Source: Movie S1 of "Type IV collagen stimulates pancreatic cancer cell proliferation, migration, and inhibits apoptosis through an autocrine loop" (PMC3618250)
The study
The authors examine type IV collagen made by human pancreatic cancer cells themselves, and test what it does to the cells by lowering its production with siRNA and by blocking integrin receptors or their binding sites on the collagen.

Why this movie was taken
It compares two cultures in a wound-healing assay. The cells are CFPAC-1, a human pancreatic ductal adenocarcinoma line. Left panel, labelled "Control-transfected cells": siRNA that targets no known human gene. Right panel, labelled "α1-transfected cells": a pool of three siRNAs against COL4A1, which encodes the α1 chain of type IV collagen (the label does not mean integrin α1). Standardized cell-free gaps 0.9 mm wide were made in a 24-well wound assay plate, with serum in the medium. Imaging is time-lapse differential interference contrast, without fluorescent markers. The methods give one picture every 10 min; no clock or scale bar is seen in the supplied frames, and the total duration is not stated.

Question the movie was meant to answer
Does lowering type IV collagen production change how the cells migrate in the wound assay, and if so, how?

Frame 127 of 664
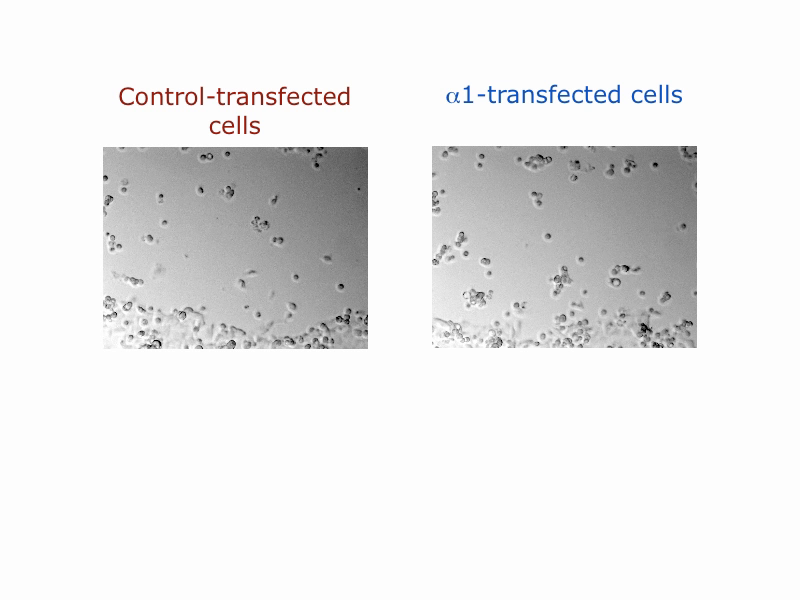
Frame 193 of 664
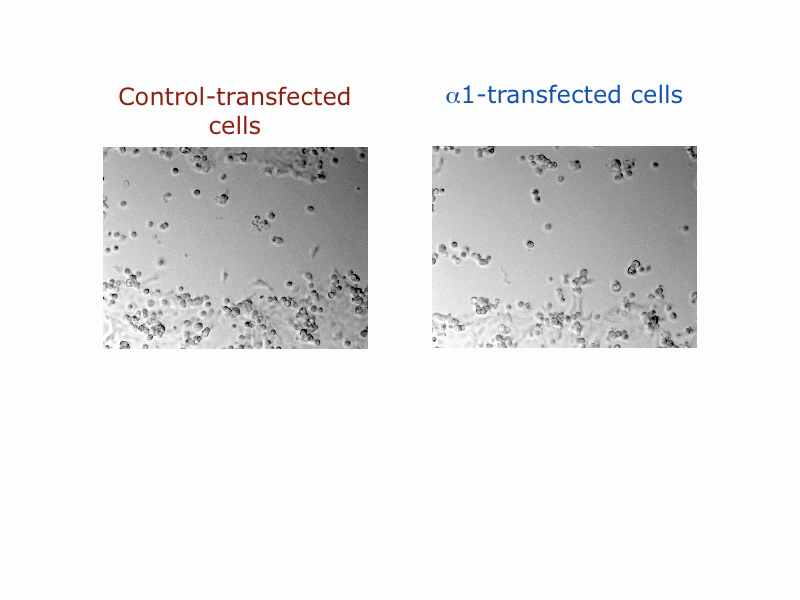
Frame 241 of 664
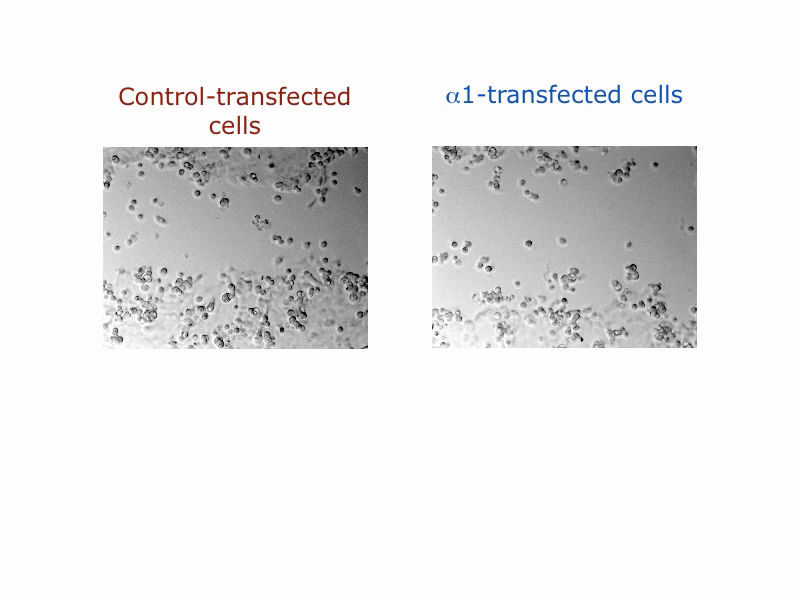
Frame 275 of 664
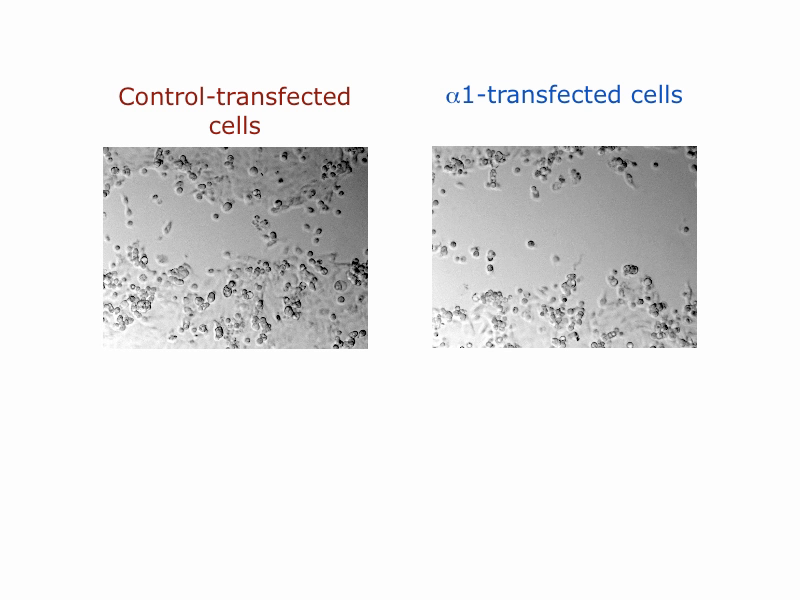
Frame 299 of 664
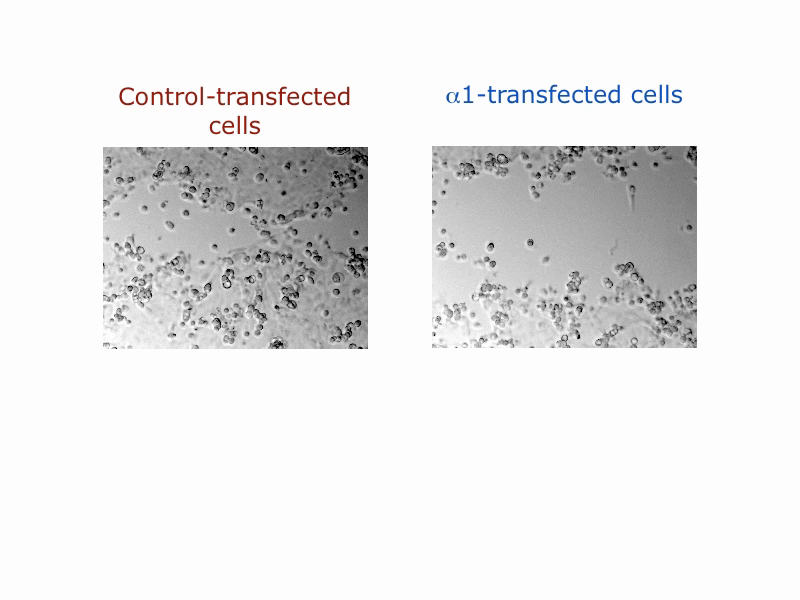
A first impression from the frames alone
Knockdown closure looks more like a prolonged start-up phase than a lasting loss of speed. Seen: control fronts hardly move until about frames 104-127, advance as sheets by 193, bridge at about 299 and close by about 361. Knockdown fronts pass through the same stages later: slow until about 275, faster from 299 to 467, bridged at about 429 and nearly closed at 529-545, with inward flow continuing after contact. They finally move almost as fast as the control fronts did. Inference: low collagen IV may mainly lengthen the time needed to condition the substrate or build traction, and a threshold amount of matrix may then permit normal speed. The acceleration is more gradual than a pure time shift. It also occurs as the gap narrows, so waning siRNA, rising cell number or cues from the approaching front are alternatives.

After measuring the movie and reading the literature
Low-collagen cancer cells creep, then speed up
In one filmed wound, pancreatic cancer cells making less collagen IV crept inward at about a third of the control speed for hours and then, over about five hours, sped up to nearly the control speed before the gap closed; why they sped up is not known.

The tests that would settle the cause cannot be run here: there is one knockdown field, one control field, no second movie and no matrix stain. What follows describes that one pair.

In the film, cells short of collagen IV close the wound late: control by image 66 of 108, knockdown by about image 102 (10 min per image). The gap curve exaggerates their acceleration, because the upper margins begin outside the picture and enter later in knockdown. I therefore measured single margins.

Two measures disagree in strength. The knockdown lower edge goes from 0.91 to 1.32 px/image with overlapping intervals, and a constant low speed fits it nearly as well as a ramp; control runs at 1.87. Cell bodies behind the edge give a clear answer. Control cells reach about 1.7 px/image by image 16-24 and hold it. Knockdown cells stay near 0.55 until about image 50 and reach 1.55 by about image 80. Counted by column block, knockdown is slower than control early in 8 of 8, accelerates in 8 of 8 below and 6 of 7 above, and reaches 80% of control in 7 of 8. Control accelerates in only 4 of 8 and 3 of 5.

Is this a longer start-up? My first comparison said no, but it omitted the resting control phase. Corrected, a roughly five-fold stretched start-up fits better (0.31 px/image) than lower constant speed (0.40) or pure delay (0.46), and a straight ramp fits best (0.24). So the first reader's 'prolonged start-up' holds as a slow ramp, not as waiting followed by normal take-off. The reader placed control onset somewhat late.

The cause is untested. Proximity to the other front remains a serious rival: time and width correlate at -0.87. At matched width later cells are faster in 3 of 4 strata, but not clearly in the narrowest. Cell density is only crudely matched, and the paper reports less growth and more apoptosis. Matrix build-up fits residual transcript and the benefit of coated collagen, but that is inference, and no threshold is shown.

The paper gives endpoint closure times, about 830 and 1000 min, without a time course. Its knockdown inset looks like a different, more open field, a warning about variation. Slower migration after COL4A1 loss is known, as is dependence on self-made matrix. What remains is the shape of one recovery curve. Replicate wells, two gap widths and a collagen IV pre-coat are the next step.

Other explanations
1. Persistently lower speed with no recovery: about 15%. For: constant-speed edge fit rms 2.6 px and overlapping edge intervals. Against: 8 of 8 blocks accelerate in cell-body velocity.
2. Pure delay then normal speed: about 5%. Against: edge rms 9.2 px, velocity rms 0.46 versus 0.31 for stretch, and inward motion from the early images.
3. Proximity to the opposite front as cause of the ramp: about 25%. For: velocity rises from 0.59 (width 140-170 px) to 1.50 (10-50 px), time and width correlate at -0.87, and at the narrowest widths (20-50 px) the time slope includes zero (-0.12 to 0.33 per 10 images). Against: at matched width later cells are faster in 3 of 4 strata (80-110 px: 0.46 at image ~52, 1.16 at ~67); control velocity shows no clear width dependence; the joint regression keeps time (0.086-0.203) but not width (-0.083 to 0.002).
4. Density or seeding: about 20-25%. Growth falls and apoptosis rises after knockdown. Round cells on the sheet: 4.0 vs 4.25 per 1000 px2 at image 0, 3.0 vs 3.8 at image 40, so slightly fewer in knockdown mid-course; flat cells and off-field density are unmeasured.
5. Waning siRNA: about 10%. Imaging start after transfection is not given in the passages read; growth effects to 70 h argue against it.
6. Well or field variation producing the whole course: not excluded. The published knockdown inset looks, by eye, like another, more open field.
7. Viewing artefact: entry of the top margin inflates gap-area acceleration, but not single-margin velocity.
Probabilities for causes 3-5, matrix build-up (20%) and unknown or combined causes (remainder) are separate from the shape readings 1-2.

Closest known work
Nearest: PMC3618250 (source, opened): same cells, slower closure as endpoint time. What is left as new: the shape of the knockdown velocity over time, in one field.
PMC7398077 (opened passages): COL4A1 knockdown slows hepatocellular carcinoma migration (impedance every 30 min, wound photographed every 3 h); passages read describe inhibition, no recovery; figures not viewed, so a recovery in its curves is not excluded.
PMC9161915 (opened passages): COL4A1 silencing reduces MKN-45 wound migration; 0 and 24 h only.
PMC5695906 (opened passages): fly hemocytes lacking LanB1 migrate more slowly and need self-made laminin for speed and persistence; different cell and protein, no late recovery in passages read.
PMC3435317 (opened passages): DIC velocimetry of wounds; untreated cells roughly constant, HGF/SF-treated distant cells accelerate gradually; similar acceleration, different cause.
PMC7991799 (opened passages): near-constant closure in several lines, slowing in others; no matrix knockdown.
PMC5356825, PMC5482641: search abstracts only.

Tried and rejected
Raw gap area as the test of acceleration (top margin enters late). First segmentation without gap continuity. Strict threshold 8/7, under which the control does not close on time. Velocity-shape fits in a check (shift 0.64, stretch 0.63, scale 0.41, shift-plus-scale 0.38), superseded by a check because the control curve there lacked its resting phase; corrected: shift 0.46, stretch 0.31, scale 0.40, shift-plus-scale 0.37, linear 0.24. For the bottom margin alone: 0.47, 0.31, 0.52, 0.43, 0.24. Two scripts crashed and were rerun. Literature searches returned no title or opening describing time-resolved recovery after COL4A1 knockdown.

